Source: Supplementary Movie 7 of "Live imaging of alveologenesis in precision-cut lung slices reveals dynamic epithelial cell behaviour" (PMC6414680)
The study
The authors cut 300 µm slices from agarose-inflated lungs of young C57BL/6 mice, keep them alive in culture on a widefield microscope, and film how the tissue behaves during alveologenesis, the period after birth when the lung's gas-exchanging air sacs (alveoli) form.

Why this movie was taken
It is part of the basic description of untreated tissue, filmed without any stain. It is a single brightfield panel (40x air objective, raw images, not deconvolved), so no colour reports a cell type or molecule. The mouse was 3 or 4 days old (the paper's text and figure legend differ). Added marks: 'a' means airspace, yellow dotted lines outline airspaces, and four red arrowheads surround a spot in the cell-dense tissue (parenchyma) between them. One image every 15 min for 18 h, played at 10 frames per second; clock at top right. Scale bar 50 µm.

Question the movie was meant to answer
What, if anything, changes in the tissue between the airspaces over 18 h, particularly at the spot marked by the arrowheads?

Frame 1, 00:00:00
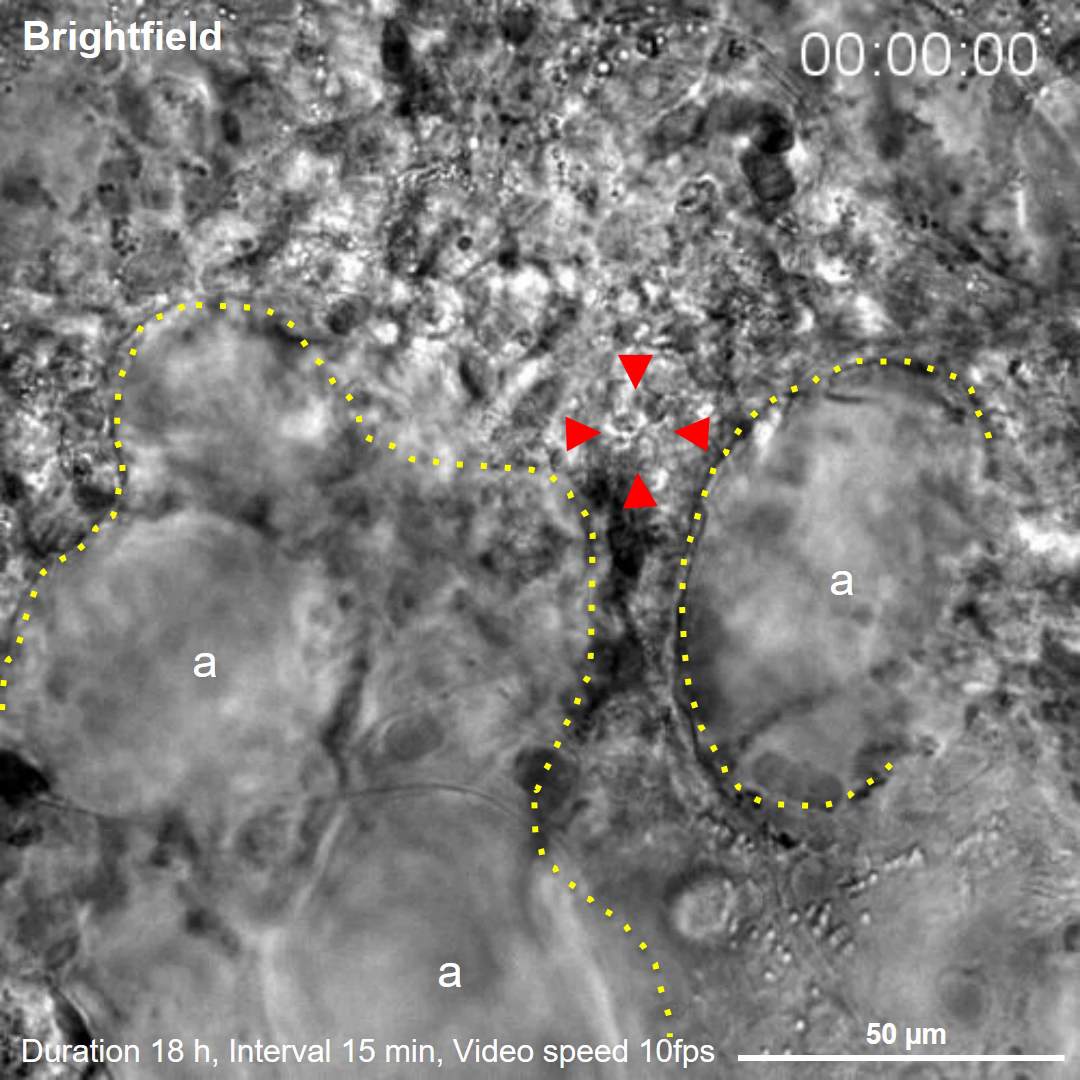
This slice holds lung tissue at the onset of alveologenesis, when the wide, simple sacs present at birth begin to be subdivided into alveoli. In the mouse lung generally, flat type 1 cells line these sacs for gas exchange and cuboidal type 2 cells secrete surfactant. The thick walls between them carry capillaries, fibroblasts and matrix. In the classical account, myofibroblasts and elastin help raise ridges, the secondary septa, that partition the sacs. Cell movement and rearrangement within the walls could also reshape them. A slice has no breathing or blood flow, so whatever changes here must come largely from the cells themselves, with the agarose and cut surfaces as possible influences.

At the start, the airspaces are smooth, rounded and pale, separated by a wall that narrows to roughly 15 µm, only a cell or two thick. Above this neck the parenchyma broadens into crowded, granular, refractile cells. A stack of dark discs there is probably red cells trapped in a small vessel. The arrowheads enclose about one to two cell widths of this packed tissue, with no clear lumen visible. Without a stain, the cell types there cannot be named. The test is whether these cells stay put, move, or open a space.

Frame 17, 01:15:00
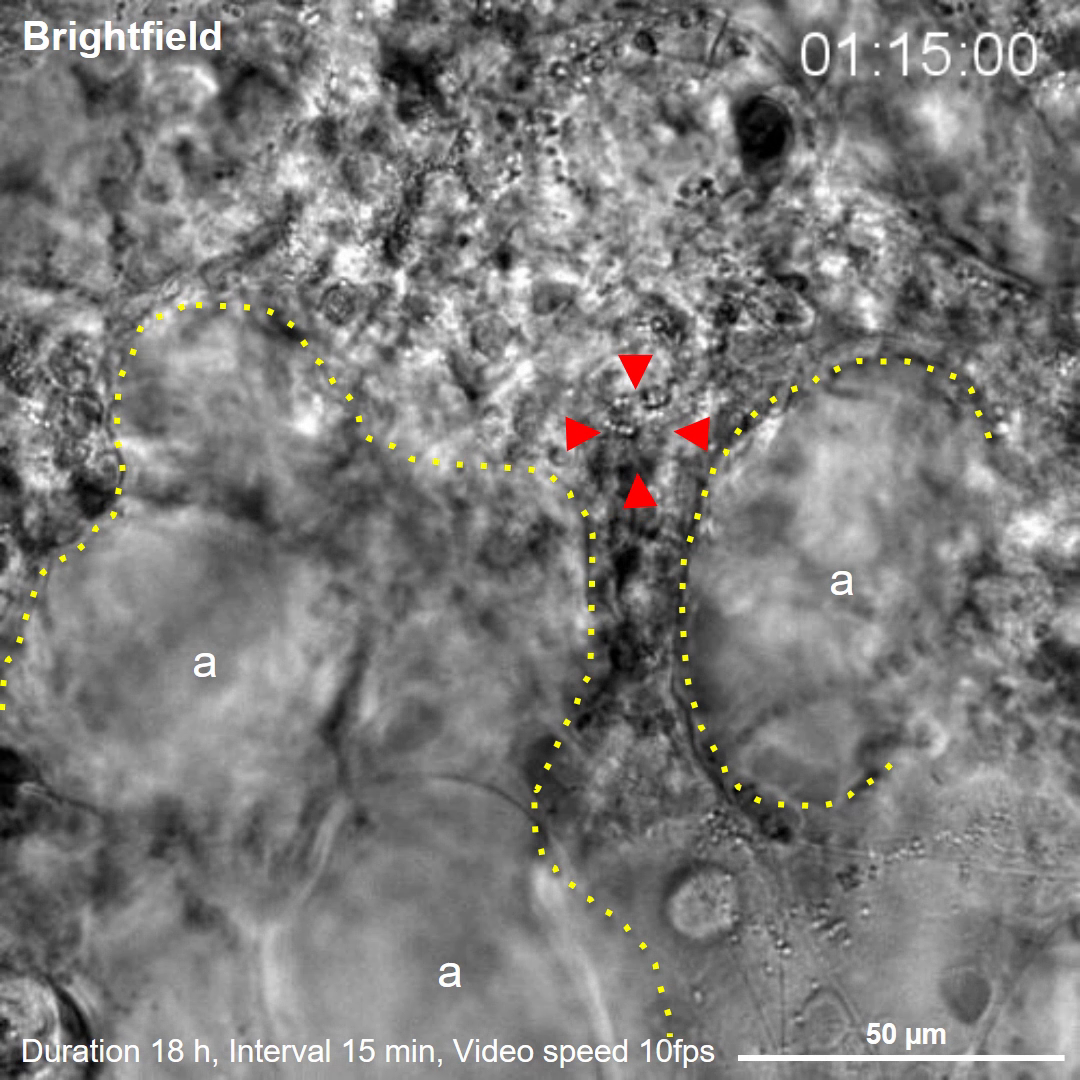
Cells within the wall are already shifting, while the airspaces they border hold their shape. Over 75 minutes the airspace edges that lie on their outlines stay there; only at the top of the right airspace does a short edge sit about 5 µm inside, and it did so from the start. The activity is therefore local to the parenchyma and not a stretching or collapse of the slice. Inside the arrowheads, the refractile granules resolve by 00:45 to 01:15 into separate groups, chiefly a short row next to the left arrowhead and a rounded cluster near the top one, about 7 µm apart. They then stay almost still between images, so they probably belong to neighbouring cells or to two parts of one cell. Nearby cell bodies also change outline, probably by actin- and myosin-driven shape change, although the slice is still settling in focus and some of this may be depth. No lumen has opened at the marked spot.

The dark material in the neck has become patchier, which may be rearrangement or a slight focus change. The dark discs round up, lengthen and round up again, with no net progress; this fits loosely held red cells but does not prove it.

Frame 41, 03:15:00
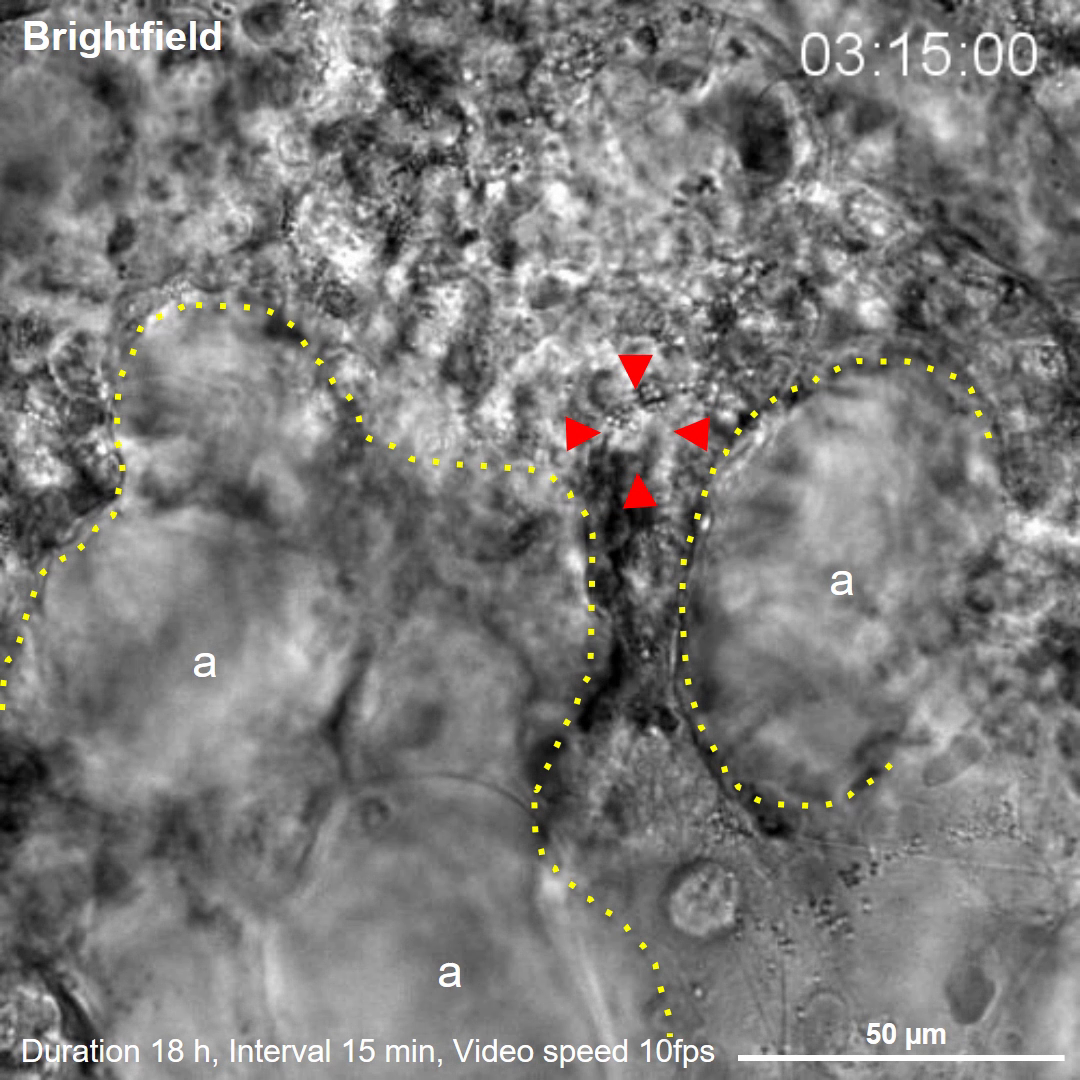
The cells at the marked spot keep rearranging, and a small clear patch now sits among them, while the two granule groups seen at 01:15 stay recognisable. The short row by the left arrowhead and the rounded cluster near the top one remain about 6 to 7 µm apart, so these two anchor points hold while the material below them changes. From about 02:00 a paler, smoother area a few micrometres across appears just beneath the left row, and it varies in shape but persists to 03:15. This could be the start of a gap as neighbouring cells draw apart, or a smooth, refractile cell body moving into the plane. It has no closed, stable border, so I would not call it a lumen yet.

Below it, the dark material in the neck gathers toward the left airspace while the right half of the wall becomes paler. This suggests that cells are redistributing within the wall, although the softer dark discs above suggest that focus has also drifted somewhat. Both airspaces keep their outlines and the neck keeps its width, so the remodelling remains inside the parenchyma, without visible stretching or collapse of the airspaces.

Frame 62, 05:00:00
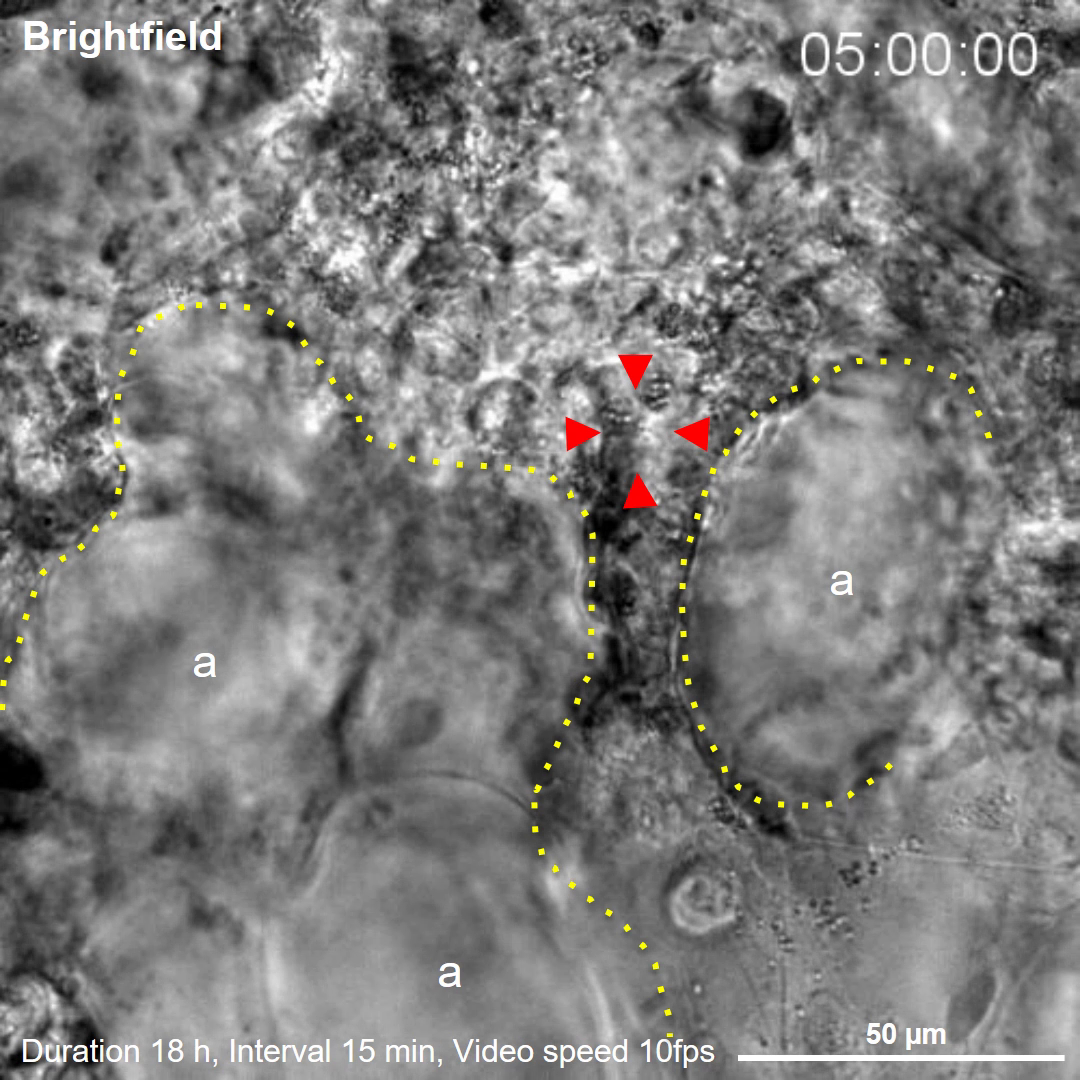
The cells at the marked spot now leave a pale area along its right side, while the left side stays packed. The two granule groups, one near the upper arrowhead and one near the left, persist to 05:00 at much the same spacing of about 6 to 7 µm, so they are not moving apart; the upper one has become a compact round cluster. Each probably belongs to one cell, or to one part of a cell, and they could be lipid droplets or surfactant-storing lamellar bodies, which brightfield cannot distinguish. From about 04:15 the tissue to their lower right brightens and stays bright in every image, as if cells there have thinned or drawn back, though a clear cell would look similar.

The smaller clear patch on the left looks like a rounded body at 04:00 to 04:15, then darker material replaces it by 04:30. A cell or protrusion passing through focus fits that patch better than an early lumen.

Rounded cell outlines emerge beside the spot, above the left airspace, and the dark material in the neck breaks up again, though focus drift may contribute. Both airspaces keep their borders, so cells are still rearranging within a stable wall.

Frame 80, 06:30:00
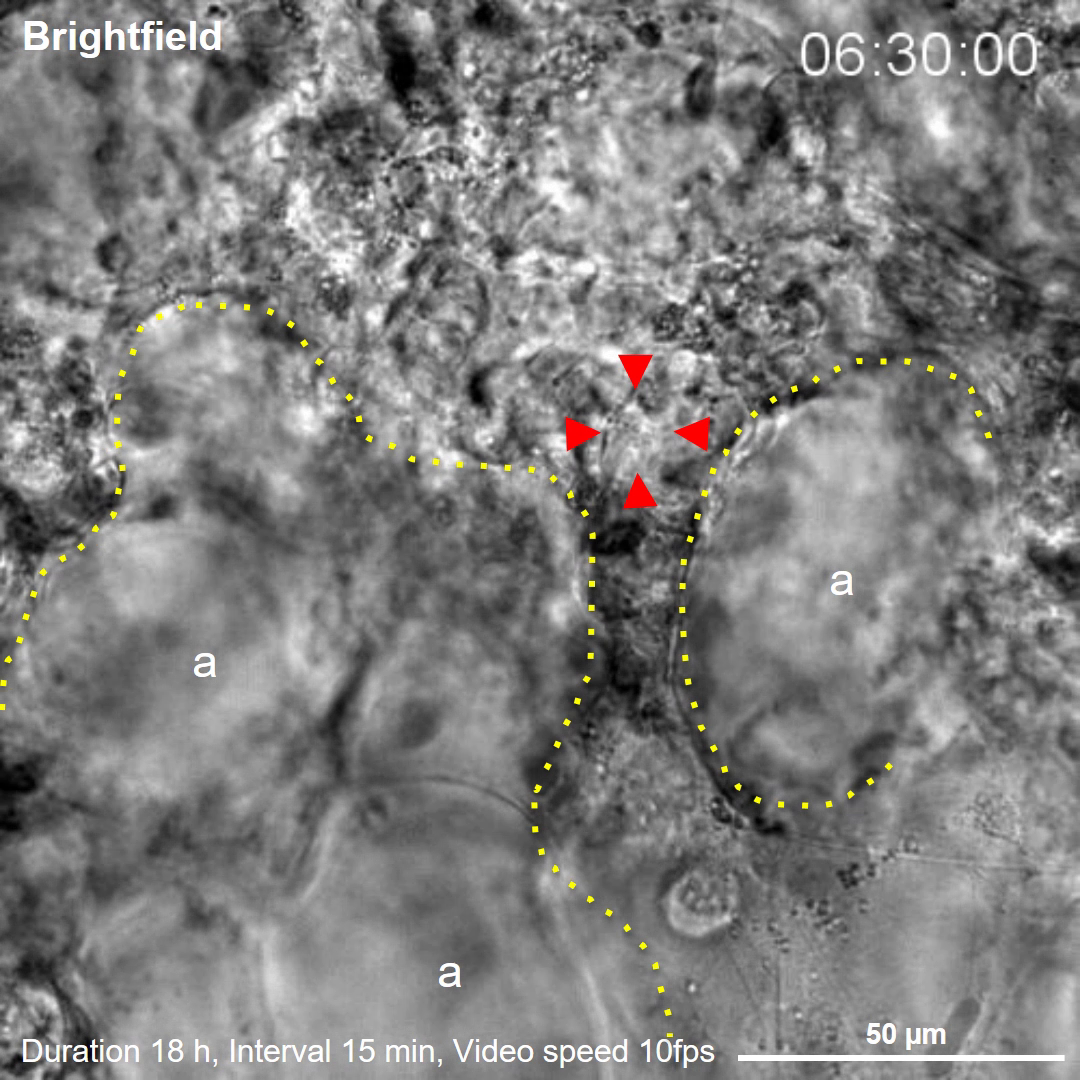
The cells at the marked spot loosen their packing, and the pale area, until now confined to the right side, spreads left to fill most of the space between the arrowheads. Until 06:00 the left granule cluster and the dark material beneath it hold their places. At 06:15 that cluster thins into a loose string, the dark material clears, and a thin, smooth, slightly curved edge appears along the left of the pale area; this is the first distinct border at the spot. By 06:30 a compact dark body lies just below, at the top of the neck, and the upper cluster is fainter but still in place. A cell probably withdrew or slid down the wall, though I cannot trace it continuously.

The pale area, roughly 8 to 10 µm across, has fine lines inside. It could be an opening gap or a flattened, clear cell. Its right part has now lasted about two hours, whereas the small left patch did not, so persistence of the border will decide.

Above the left airspace, rounded outlines reshape at almost every image, which suggests that many parenchymal cells are motile, although some may be crossing the focal plane. The airspace borders hold.

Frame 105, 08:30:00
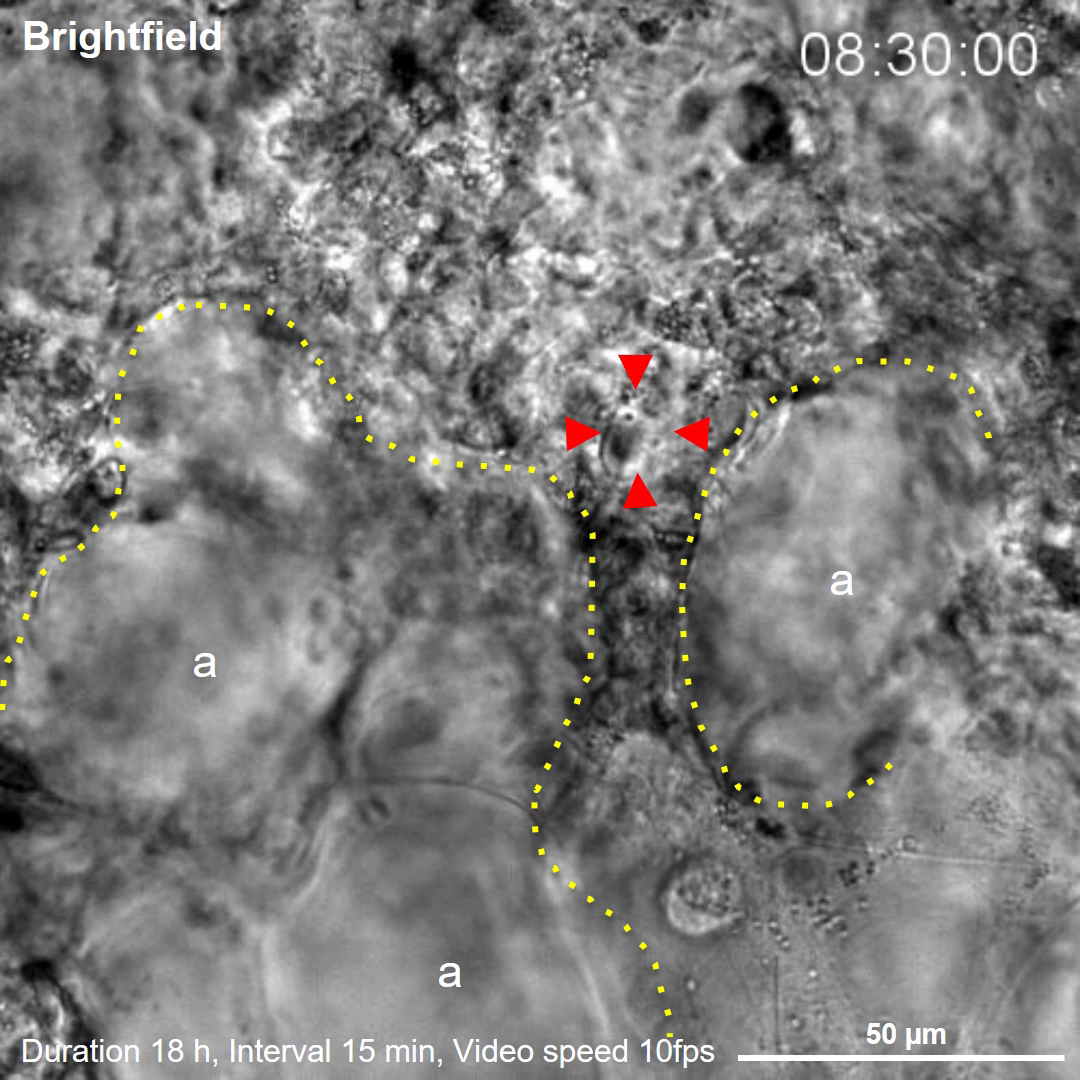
The cells at the marked spot keep the pale area and its left border, and a dark body then appears inside it. The thin edge first seen at 06:15 is traceable in nearly every image, and by 07:45 to 08:00 it turns the lower left corner and runs along the base, so the pale area is bounded on two sides. That continuity favours one structure, a small cavity or a clear cell, over chance gaps between moving cells. By 08:15 a compact dark body sits just inside the left arrowhead, and at 08:30 it is a smooth oval about 4 by 6 µm lying against the inner face of the border, with a small bright droplet or vesicle just above it. The oval could be part of a cell, a nucleus or a denser zone of the clearing; its darkness alone cannot decide. The rest of the area, toward the right, stays pale but has no clear edge there.

The large rounded outline above the left airspace is lost after 07:00, by movement or defocus. One dark disc upstream now measures roughly 8 by 11 µm, large for a single mouse red cell, which weakens my red-cell reading. The airspace borders still hold, apart from slight darkening along the left one beside the top of the neck.

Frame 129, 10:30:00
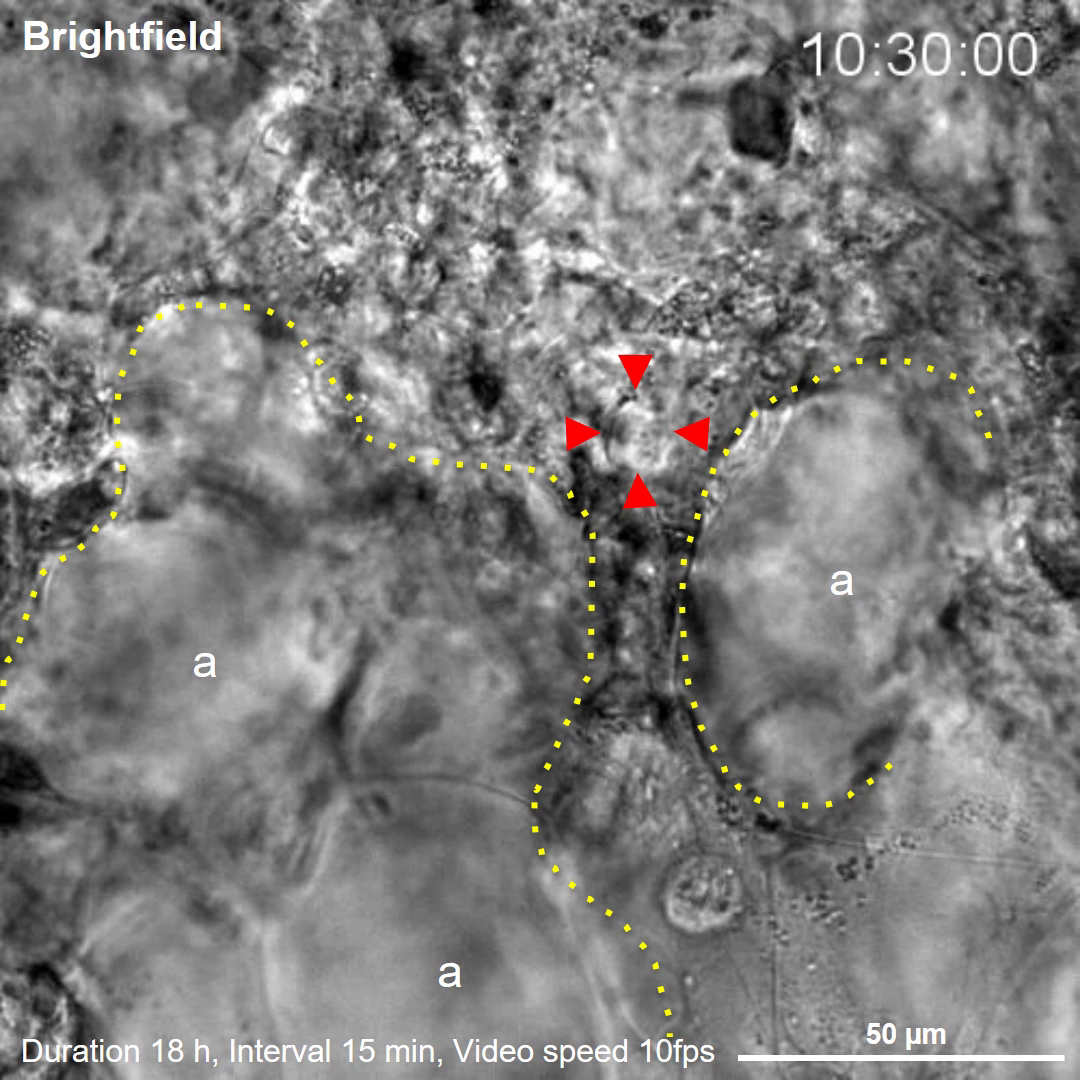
The cells at the marked spot keep the bounded pale area, and the dark oval inside its left edge comes and goes before fading. The oval and the droplet above it persist to 09:00. At 09:15 the oval is mostly gone and the curved left border shows against a pale interior, but a dark patch fills the same place again at 09:30 and 09:45, under a short arc of granules and above a bright crescent. It greys by 10:00. By 10:30 a pale area roughly 9 by 11 µm fills the spot, edged on its left by the same dark curve. The right part stayed pale throughout, so a cell or protrusion moving over or into a small cavity would explain this, as would a clear cell with mobile contents.

Above the left airspace, a rounded cell outline forms around 09:30 beneath a compact dark body that is already there at 09:00, then fades by 10:30 while the dark body stays. A thin oblique edge also emerges above the spot, perhaps a cell border or fibre. The large dark disc turns angular, which again fits a single red cell poorly. The right airspace keeps its border, while tissue darkens at the left one beside the top of the neck.

